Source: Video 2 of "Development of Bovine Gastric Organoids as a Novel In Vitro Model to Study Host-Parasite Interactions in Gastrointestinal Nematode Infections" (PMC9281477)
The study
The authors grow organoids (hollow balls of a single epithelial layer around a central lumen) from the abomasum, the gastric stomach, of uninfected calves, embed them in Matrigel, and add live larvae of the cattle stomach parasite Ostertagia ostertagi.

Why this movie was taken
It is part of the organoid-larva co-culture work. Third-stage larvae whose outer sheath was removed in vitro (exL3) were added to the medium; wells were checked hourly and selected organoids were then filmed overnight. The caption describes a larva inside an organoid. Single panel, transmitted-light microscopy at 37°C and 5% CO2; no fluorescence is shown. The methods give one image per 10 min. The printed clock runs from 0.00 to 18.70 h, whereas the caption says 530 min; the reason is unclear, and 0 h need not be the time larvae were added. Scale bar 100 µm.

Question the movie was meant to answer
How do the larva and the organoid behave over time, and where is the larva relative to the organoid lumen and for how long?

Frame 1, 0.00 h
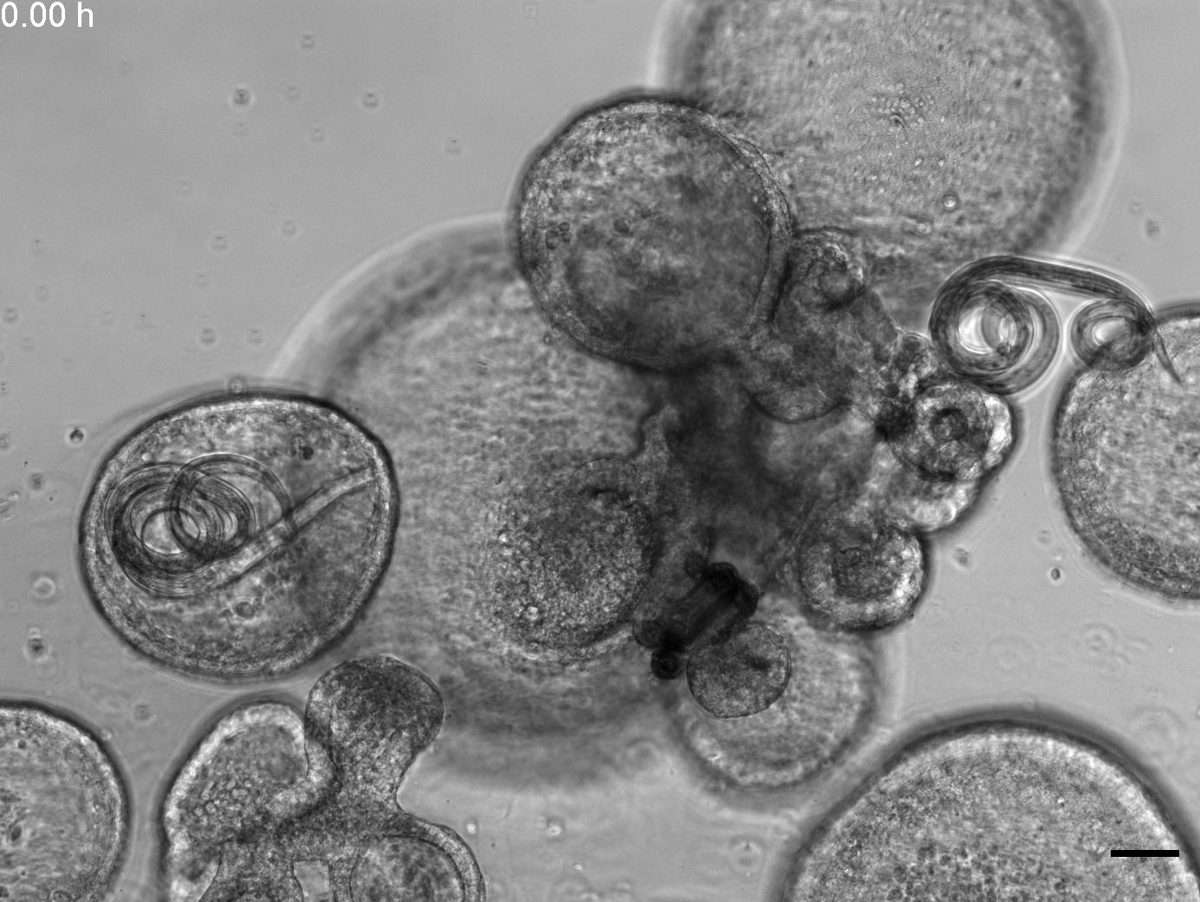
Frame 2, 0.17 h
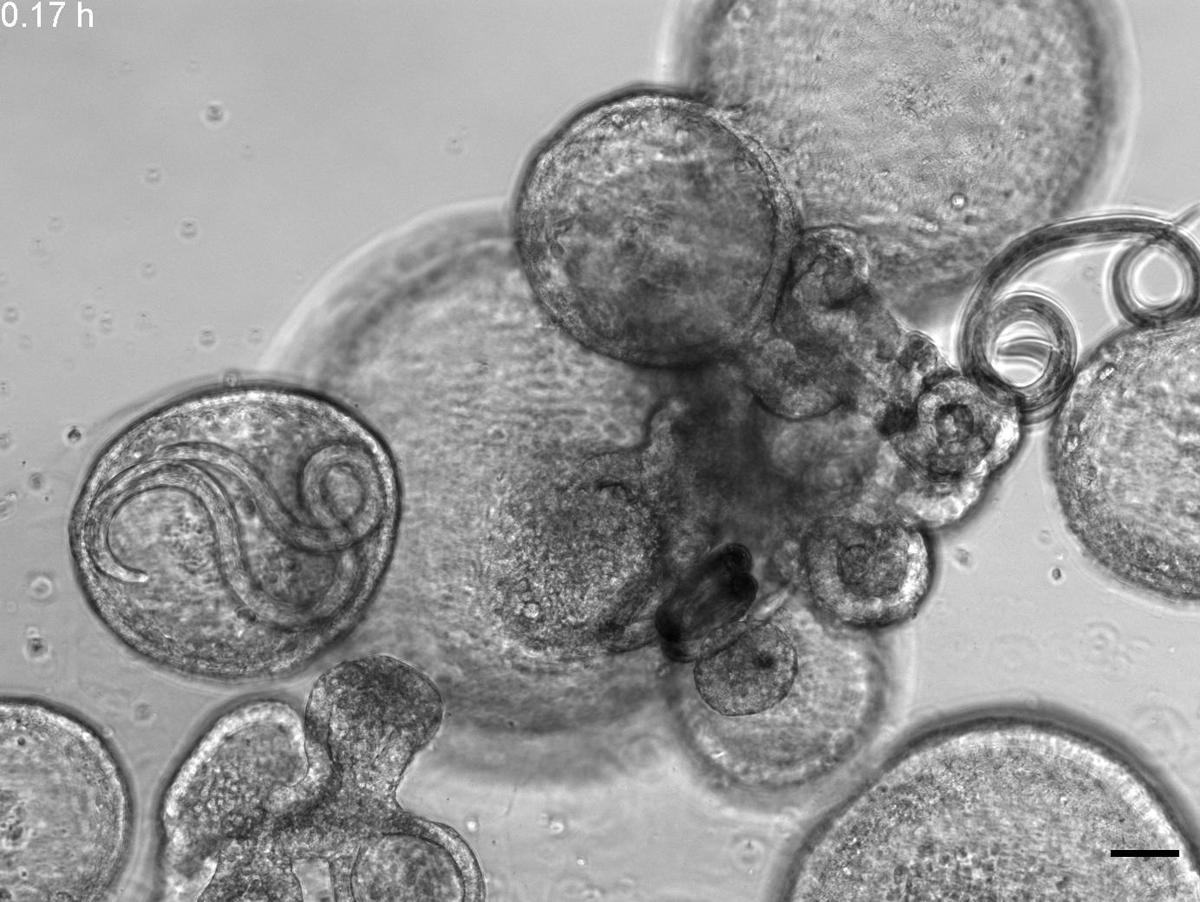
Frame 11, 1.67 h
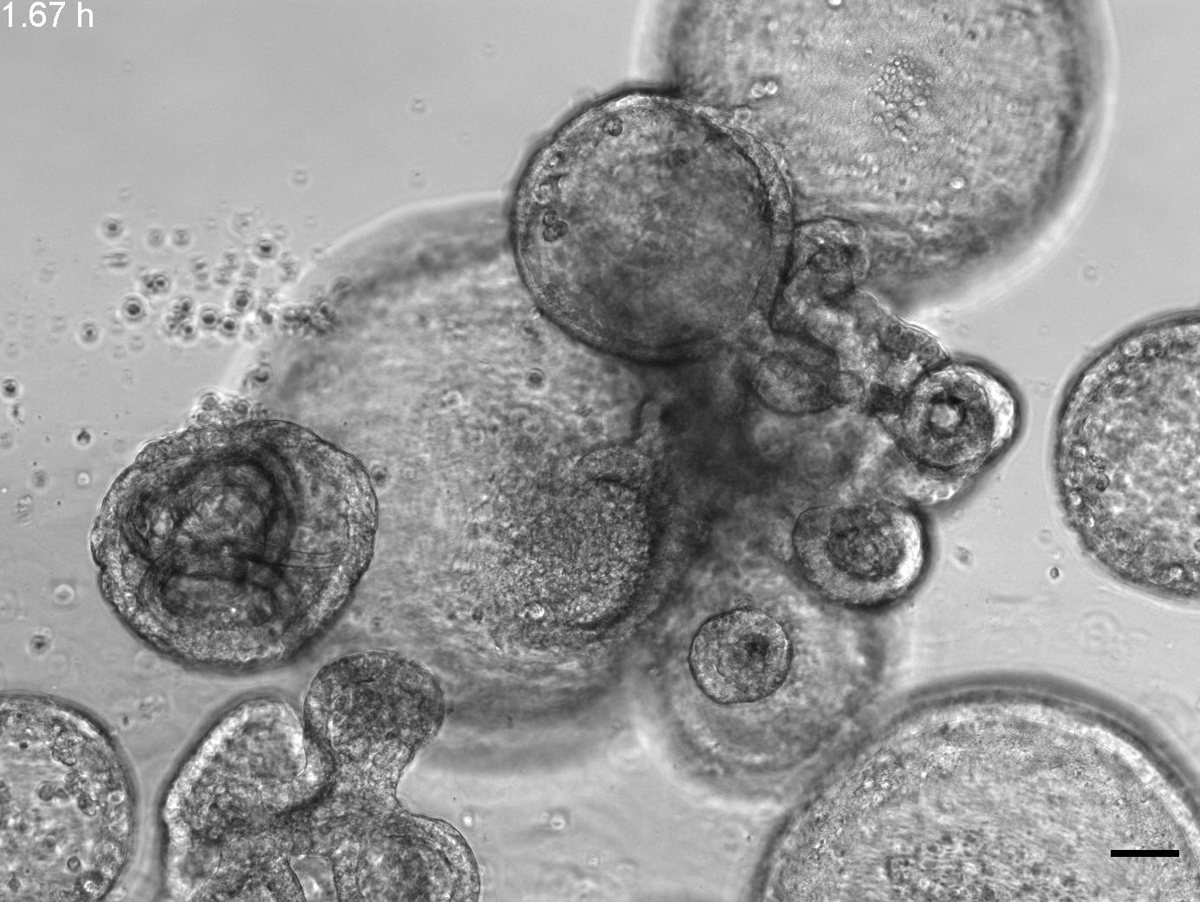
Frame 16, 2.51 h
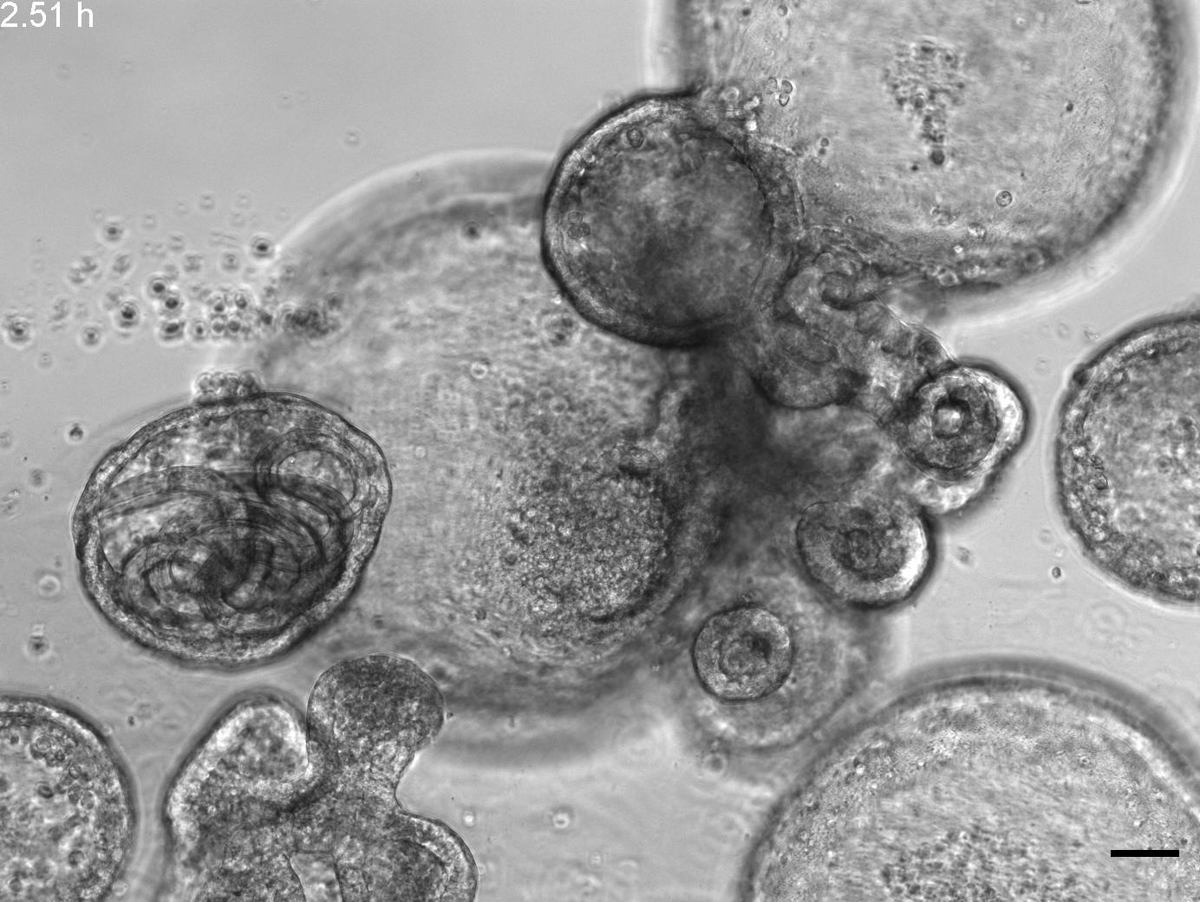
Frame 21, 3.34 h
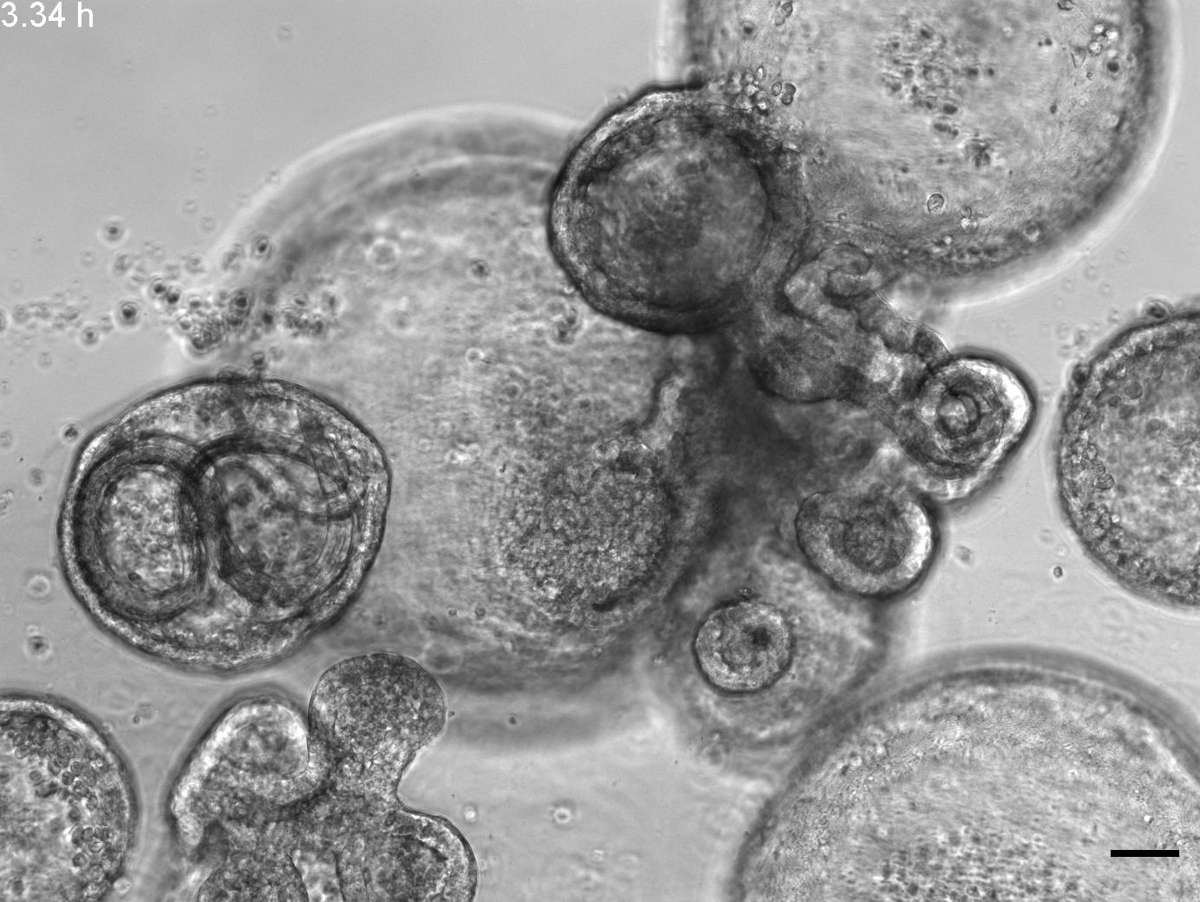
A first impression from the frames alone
Repeated slow filling and sudden venting in a cyst with no visible worm. The notes record seven abrupt losses near 1.0, 3.5, 4.7, 7.5, 9.8, 13.0 and 15.3 h, some within one ten-minute step, mostly followed by gradual refilling. Intervals run from about 1.2 to over 3 h, so this is not a strict clock. Inference: secretion raises tension until a small region of junctions opens and reseals. Inflation-rupture cycles are known in Hydra spheroids, and the study's unexposed organoids did not show such losses. Larval products in the shared medium could drive filling, so a general epithelial property and a parasite effect are not separated here.

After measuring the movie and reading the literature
Two organoids beside worms shrink abruptly and refill
In one dish with live stomach-worm larvae, a large hollow organoid abruptly shrank seven times in 19 hours, usually swelling again in between, and one neighbour did likewise at different times; why is untested.

No tracer, blocker or size-matched larva-free cyst was filmed, so neither mechanism nor parasite effect can be tested here. What is seen is firm: the large central cyst loses size abruptly at all seven listed times, 1.0, 3.5, 4.5-4.7, 7.5, 9.85, 13.0 and 15.2 h. Its rim jumps inward 36-79 px (about 50-115 um) against a usual outward step of 3 px. The opposite rim moves inward at all seven, clearly at six, the texture between contracts, and another large cyst in the same frames never jumps. A second matcher agreed in six of seven. Two corrections: the 4.7 h event takes two frames, and refilling nearly stops after 13 h.

Of six cysts tracked, the upper-right one shows the same sawtooth; the infested cyst collapses with a larva inside, the right-edge cyst steps once, and two never do. So this is a property of some cysts. Central and upper-right losses never share a frame, which suggests local failures, although the infested and upper-right cysts shrink within a frame of the central loss at 3.5 h.

'No visible worm' is too strong: a defocused larva overlies the central complex in frames 1-9, including the first loss. Three of seven losses occur with none in the frames viewed, though a quick passage could be missed.

Build-up of fluid, an abrupt leak and resealing is the likeliest reading, but inferred. Particles do not rise beside the central cyst at its losses, while the same count catches the infested cyst's plume. Contraction without leakage stays possible.

The other movies show no repeated losses in eight organoids measured. The main movie resampled hourly still reveals them, so sampling is not the reason. But the three exposed organoids there also lack them, apart from one small fall, so the contrast does not point to the parasite; all are smaller than the central cyst.

The paper shows larvae in lumens, larval holes and ballooning (Figures 7-9, Supplementary Figures 9 and 11), with no repeated losses found in text or figures. Collapse and re-expansion are documented and modelled as rupture in pancreas-derived organoids (PMC7903752). What remains new is tissue, larvae, pace, and a cyst of about 600-830 um, a size where that study found oscillation rare. It is a clear new case of a known kind.

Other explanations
1. Larval puncture starts or causes the leak (about 30 %, compatible with the best explanation). For: a larva overlies the central complex at the first loss; another crosses the upper-right cyst at frame 10, two frames after its first loss; larvae open holes between cells (Figure 8, Supplementary Figure 11). Against: 3 of 7 losses have no larva in view. Sampling at 10 min could miss a fast passage.
2. Parasite products drive filling or weaken the wall (about 40 % for a share in filling, about 20 % for causing the losses). For: the paper's ballooning under ES. Against causing losses: 3 of 3 exposed organoids in Movies 3 and 4 balloon without repeated loss, as does the bottom-right cyst here. Those in Movies 3 and 4 are smaller, so size and exposure are confounded. Not tested.
3. Fluid transfer between connected lumens (about 10 %). The upper-right cyst does not swell abruptly at central losses. The central rim moves out more at upper-right losses (7.2 versus 3.5 px; local excess positive in 10 of 11), which fits relief of crowding or slight transfer; not separable.
4. Active contraction without leak (about 15 %). Not excluded, and favoured by the absence of expelled particles; hours-long recovery fits leakage better.
5. Focus drift or displacement (<3 %). Against: opposing rims, interior contraction, steady neighbour.

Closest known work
Nearest, opened: PMC7903752. Pancreas and bile-duct-tumour organoids inflate, suddenly collapse and expand again; three analysed organoids had 7, 3 and 2 events over 6 days, unsynchronised, modelled as rupture and outflow. Same: sawtooth, sudden loss, refilling, proposed mechanism. Left as new: bovine stomach tissue, larvae in the dish, losses every 1-3 h, and cysts where the central one is about 600-830 um in extent, whereas that paper finds oscillation frequent below 400 um and much rarer above.
PMC9281477 (source, opened): ballooning and larval holes, no repeated loss found.
Ruiz-Herrero 2017, hydraulically gated oscillations: known only as cited in PMC7903752; not found or opened.
PMC8456012 (keyword lookup only, no text returned): not usable as evidence.
PMC6773445 (abstract only): pressure feedback in zebrafish inner ear.

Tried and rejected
Focus drift, stage movement and sideways displacement: rejected. Particles as an outflow marker: not supportive for the central cyst. Reciprocal exchange between cysts: not supported. Hourly sampling as the reason the other movies look smooth: resampled hourly, the main movie still shows 4-6 drops in the central and 6-8 in the upper-right cyst, so repeated losses of this relative size should have shown there. Area segmentation in Movie 4 failed for ES and gave a false 13 % drop for larvae; rim profiles show both growing steadily. The area method in Movie 1 merged two organoids; replaced by rim profiles. A feature-matching script gave no output. Extent tracking is noisy.

